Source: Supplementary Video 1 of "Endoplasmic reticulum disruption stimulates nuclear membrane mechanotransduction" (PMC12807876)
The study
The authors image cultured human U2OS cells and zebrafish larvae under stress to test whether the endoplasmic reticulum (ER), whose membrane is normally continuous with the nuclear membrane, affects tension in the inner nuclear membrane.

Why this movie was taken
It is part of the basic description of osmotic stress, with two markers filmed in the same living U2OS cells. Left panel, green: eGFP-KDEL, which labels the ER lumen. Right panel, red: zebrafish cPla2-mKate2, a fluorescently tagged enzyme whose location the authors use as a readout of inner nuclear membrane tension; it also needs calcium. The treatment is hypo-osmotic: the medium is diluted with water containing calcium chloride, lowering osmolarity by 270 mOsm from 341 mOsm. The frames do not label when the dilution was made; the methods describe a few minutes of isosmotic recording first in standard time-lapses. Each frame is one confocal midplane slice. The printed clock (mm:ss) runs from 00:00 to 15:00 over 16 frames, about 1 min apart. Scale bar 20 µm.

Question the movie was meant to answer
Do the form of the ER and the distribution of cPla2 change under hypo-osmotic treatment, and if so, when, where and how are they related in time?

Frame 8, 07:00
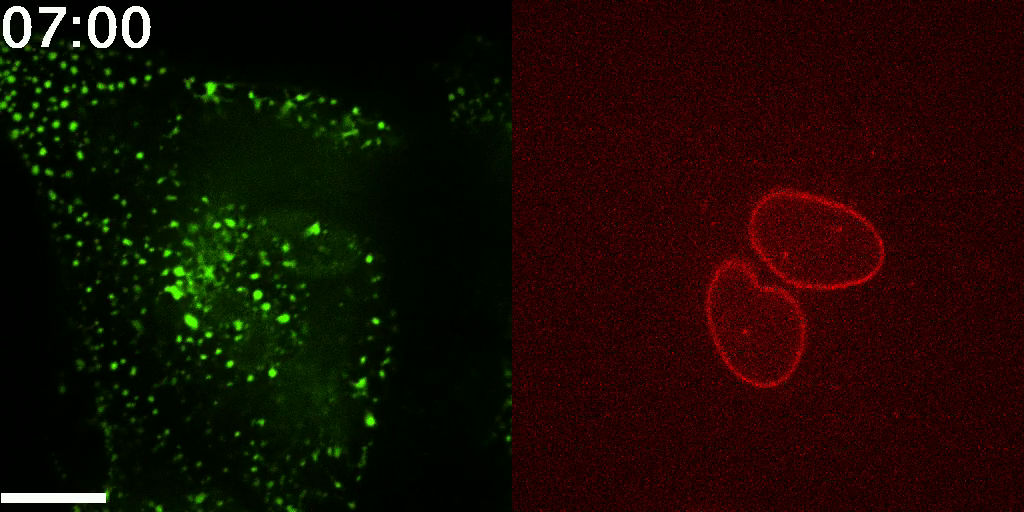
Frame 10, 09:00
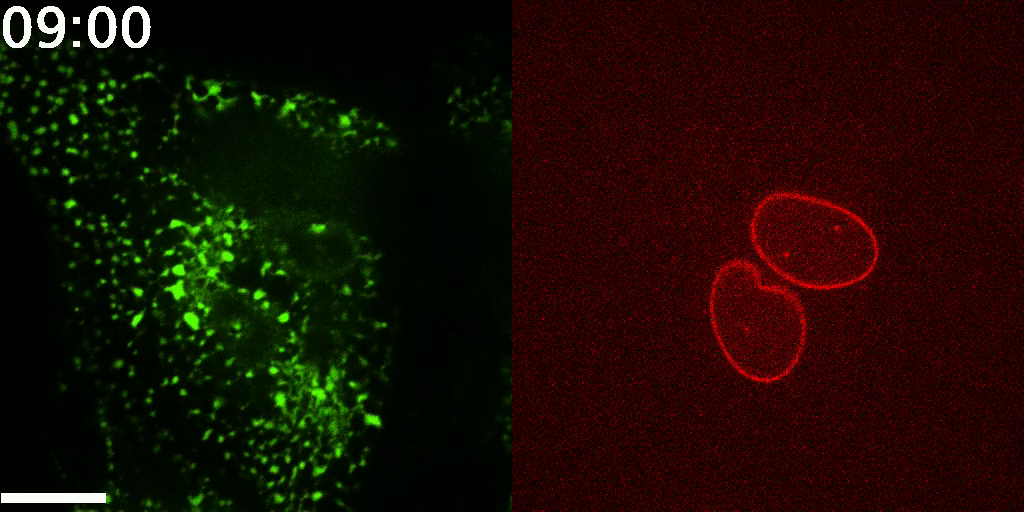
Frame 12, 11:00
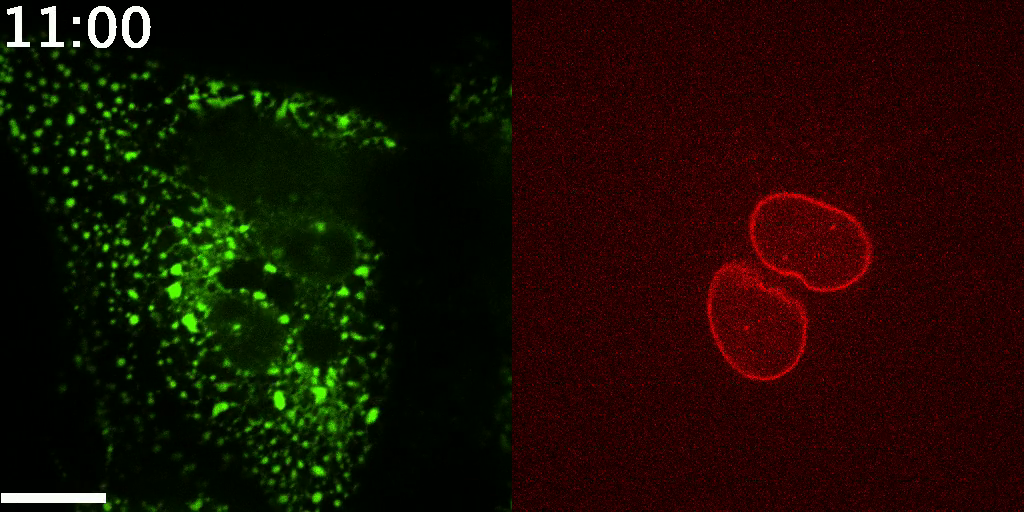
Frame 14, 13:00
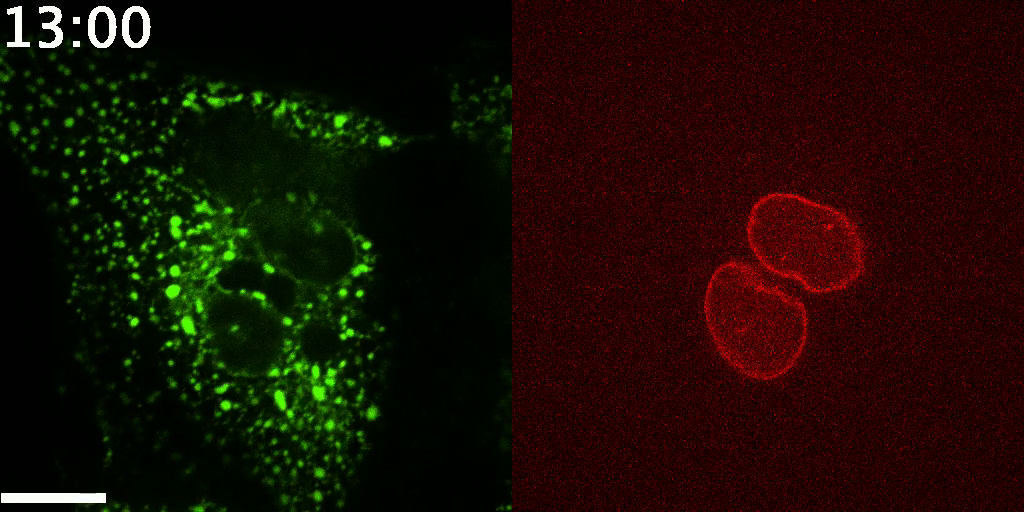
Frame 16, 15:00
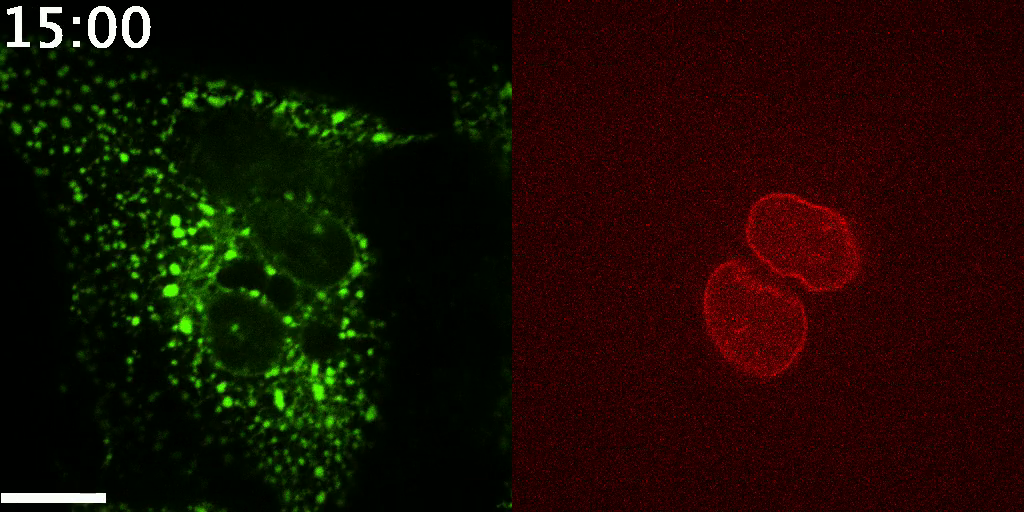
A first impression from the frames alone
Large KDEL-free compartments appear beside the nuclei as the nuclear sections get smaller, and the envelope is concave facing those in the gap. Seen: two sharply bounded KDEL-free pockets, about 5-6 µm each, become distinct in the gap by 09:00. A third appears beside the lower nucleus. The lower nucleus has a notch from 06:00 and the upper nucleus a dent by 11:00. The pocket nearest the lower nucleus partly overlaps its upper lobe in the cPla2 channel, where the rim is ragged, so it may lie partly beneath or above the nucleus. Guess: these are swollen endolysosomes, or plasma-membrane invaginations (vacuole-like dilations) formed as surplus surface is taken back during volume recovery. The late timing leaves room for the second option. Either would put a local load on the nucleus that a uniform-swelling picture leaves out. The notch precedes clear pockets, so it may have another cause.

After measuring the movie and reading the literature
Clear pockets beside nuclei, seen at mismatched depths
In one cell with two nuclei, three clear compartments about 5-7 micrometres wide become visible after the medium is diluted, one of them next to a new shallow dent, but the two colour panels show different depths, so the movie cannot show that the compartments form late or push on a nucleus.

The tests that would decide this claim cannot be run: there is no same-plane z-stack and no membrane, fluid or lysosome marker. Contact, pushing, late formation and origin are therefore untested.

What is seen: in one cell with two nuclei, three KDEL-poor pockets become distinct 08:00-10:00 on the clock. They measure about 5-7 µm with a core-relative threshold, and do not grow clearly after 10:00-11:00. They read 14-15 counts, against 20-22 in the nuclei, 24 in one ER-free cytosol region and 4 outside. They are probably vacuoles. Video 5 has a similar body, where a cytosol-filling sensor drops to background; Video 4 has none clear. That is 1 of 2 comparable movies.

The main correction concerns depth. The two panels match before the shock and not after: ER vesicles fall inside the red nuclear outlines, and one pocket lies 91-99% inside the outline of the lower nucleus. Videos 4 and 5 show the same mismatch. The paper's analysis schemes give a likely reason. The ER midplane is the slice with the largest ER area, and the cPla2 or ALPIN midplane is the slice with the largest nuclear area. Once the ER breaks up and the cell swells, these need not coincide. That the movie was assembled this way is inference. Either way, green nuclear sections grow just as the pockets appear, so their appearance may be a change of slice. The late-timing argument for plasma-membrane invagination falls, and overlay of panels cannot show contact.

The dents give weak support to a local load. One new dent, in the upper nucleus, deepens from about 0.2 to 0.9 µm by 11:00 beside one pocket. But only one of three pockets has such a dent. The lower notch precedes clear pockets. The third pocket touches no nucleus. The dent shallows slightly while its pocket stays the same size, and the cPla2 rim there was already slightly brighter before it formed. No new dent at a vacuole is seen in 0 of 2 other time-lapses, and unshocked nuclei in Video 2 are notched without vacuoles. A KDEL-poor body was also present beside the lower nucleus before the shock.

The paper shows this cell in Fig. 1a without mentioning pockets or local dents, and reports general shrivelling during recovery. Early hypotonic vacuoles are known (PMC11599563). What is left as new is a possible vacuole-on-nucleus indentation, resting on one dent in one cell.

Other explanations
1) Slice selection or focal shift makes pockets appear (about 65% as the main cause of the apparent timing; compatible with vacuoles). For: ED Figs 6b, 7b rules; green sections grow as pockets appear; pocket sizes flat soon after appearance; Video 5's vacuole appears within one frame with a dip in red frame-to-frame correlation (0.924 vs 0.972-0.980). Against: the rules are stated for analysis, not explicitly for the movie.
2) Dents from envelope slackening during volume decrease or from the neighbouring nucleus, or a changed slice of an already curved nucleus (about 65% for the dents together). For: early lower notch; the paper's shrivelling; Video 3 nucleus concave facing its neighbour; Video 2 notched at baseline. Against: the upper dent is at pocket B.
3) Pocket C is the baseline KDEL-poor body, swollen or displaced (about 45%): similar size and side, about 5 um away, no continuous track through f6-9.
4) ER-free cytosol only (about 12%): pockets are darker than the cytosol region measured, but local thickness and out-of-focus light matter.
5) A nuclear lobe seen at another depth, for pocket A (about 5%): A is inside the red outline, but is darker than both nuclei and separated from the nuclear section by beaded KDEL signal.
6) Plasma-membrane vacuole-like dilation versus endolysosome: cannot be separated; the late-timing argument for the former is lost.

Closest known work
PMC11599563 (opened; nearest): hypotonic vacuolation in mammalian cells; names EarlyVacs (during RVD) and LAMP-1-positive LateVacs, and cites vacuoles within 5 min and within 10-30 min of hypotonic treatment. Same: clear vacuoles in diluted medium. Differs: its own vacuoles become visible at about 30 min and enlarge over hours; passages read say nothing on nuclear dents.
PMC4490354 (opened): vacuole-like dilations about 2 um at the ventral surface after return to isotonic medium, cleared in about 3 min. Here medium is not returned, pockets are larger and persist at least 5-7 min.
PMC10120019 (abstract only): lipid droplets as intracellular stressors that deform nuclei.
PMC2593798 (abstract only): huntingtin aggregates focally distort the envelope.
PMC9375157 (abstract only): the yeast vacuole shapes the nucleus.
Left as new: only a possible local indentation of the envelope by early hypotonic vacuoles, resting on one dent.

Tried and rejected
Convex-hull dent depth on watershed masks: dominated by the neck between nuclei, not used; its overlap values are approximate in the gap. Ray-cast rim: upper nucleus f7, f8, f10 jumped to an internal spot, dropped; later lower-nucleus values noisy. Post-shock green widths in a check (7-8 um) are shortened by bright puncta, not used. A check's Video 5 vacuole size leaked into background, replaced by a check. My earlier statement that A keeps growing is withdrawn: with a core-relative threshold sizes are flat after f11-12. Rim brightness at the dent gave no sign of a tension change. Red signal cannot test exclusion in Video 1, since cytosolic cPla2 is near background.

